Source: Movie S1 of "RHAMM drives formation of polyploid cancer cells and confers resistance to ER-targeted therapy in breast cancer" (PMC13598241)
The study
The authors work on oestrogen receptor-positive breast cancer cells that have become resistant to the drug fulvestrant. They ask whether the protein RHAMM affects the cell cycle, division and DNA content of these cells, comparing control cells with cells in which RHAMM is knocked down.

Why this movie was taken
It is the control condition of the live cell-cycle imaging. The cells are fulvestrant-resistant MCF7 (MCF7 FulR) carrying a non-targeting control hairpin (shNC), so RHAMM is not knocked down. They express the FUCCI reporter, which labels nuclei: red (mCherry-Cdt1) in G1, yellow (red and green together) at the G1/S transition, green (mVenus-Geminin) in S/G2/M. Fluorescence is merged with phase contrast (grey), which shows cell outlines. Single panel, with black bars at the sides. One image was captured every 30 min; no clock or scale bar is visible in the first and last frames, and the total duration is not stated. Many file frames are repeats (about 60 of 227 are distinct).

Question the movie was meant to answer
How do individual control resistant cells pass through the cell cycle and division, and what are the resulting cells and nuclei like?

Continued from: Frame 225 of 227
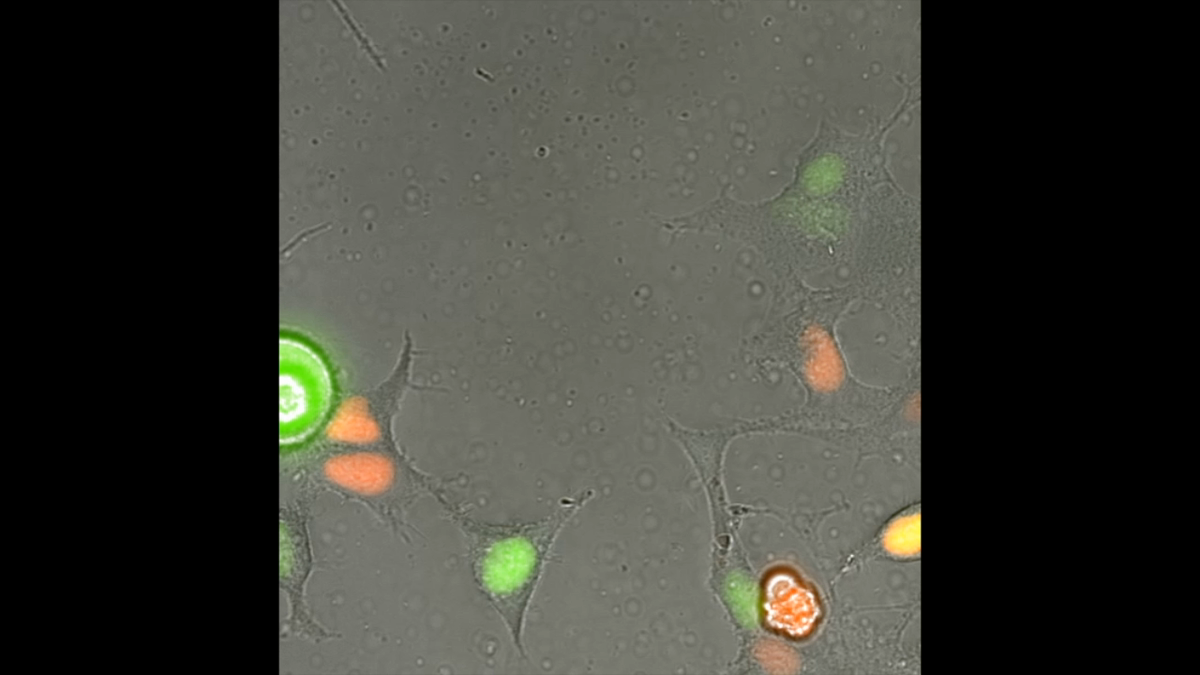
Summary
FUCCI follows the switch between two ubiquitin ligase systems: APC/C-Cdh1 removes Geminin in G1, and replication-coupled degradation removes Cdt1 in S phase. With 30 min images, the film spans about 30 h, plus any gap near frames 185–188. The cells cycled asynchronously. At least five mononucleate cells divided normally in two (two at frames 35–39, then 155–159, 166–170 and 174–178). The two spread binucleate cells stayed in mitosis for about 1.5–2 h and divided abnormally, probably through multipolar spindles. The first split into four bodies at frame 28 (about 3 h); two rejoined within 30 min, and the remaining three cells probably re-merged by frame 88 (about 11 h). The resulting cell reached G1/S around frame 118 (about 15 h), cleared Cdt1 by frame 159 (about 21 h) and rounded with diffuse Geminin at frame 218 (about 29 h). It had not divided when last seen. The second made three daughters that stayed apart: a small cell that entered S phase near frame 166, a micronucleus-bearing cell still double-positive at the end, and a binucleate cell that probably rounded at frame 188, then blebbed without recovering and was probably dying.

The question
The movie answers this partly. Mononucleate cells usually progress from Cdt1 to Geminin, clearing Cdt1 within about an hour, then round, lose Geminin and make two daughters. Abnormal division also occurs in these cells, labelled as controls: binucleate cells split into three or four, giving binucleate, lobed or micronucleated products, and one set became a multinucleate cell that still entered S phase and mitosis (frames 88–225). A few cells in one field cannot give frequencies, and FUCCI does not measure DNA content. What RHAMM does cannot be read from this film. Movie S2, described as the RHAMM knockdown, shows the same cells as this film near the end: the blebbing cell, its neighbours and their colour changes match image by image (about frames 188–221 here). The two films overlap in one field, so they cannot serve as independent control and knockdown until the labels are explained.

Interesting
First, the daughters of a four-way division seem to re-merge in steps (frames 28–31, 73–88). Reversed cytokinesis could preserve a polyploid genome that multipolar division would otherwise scatter. I am fairly confident, because their nuclei moved together and changed phase nearly together, and division into two to four daughters followed by fusion is known in other cells [PMC4891019]. A membrane marker, tubulin and centrin imaging, and dye exchange between daughters would test it.

Second, products of the abnormal mitoses left G1 late. Two ordinary sisters born at frame 39 cleared Cdt1 about 12 h later (frames 125 and 133). The merged cell took about 16 h, the small daughter about 17 h, the micronucleus-bearing daughter more than 24 h, and the binucleate daughter was still in G1 at about 20 h. The merged cell's later S/G2 was not long (about 10 h, against 11–12 h in the earlier pair of sisters), so the delay seems to lie before replication. DNA damage, aneuploidy or p53 signalling could cause it. My confidence is moderate, as the cells are few. EdU and PCNA imaging with p21 and 53BP1 reporters would test it.

Third, a rounded Geminin-positive cell moved onto the merged cell and later appeared inside its outline during mitosis (frames 185–225). Entosis or engulfment could explain this, and might disturb division; I am unsure, as overlap looks similar. Confocal sections with membrane and lysosome markers would decide.

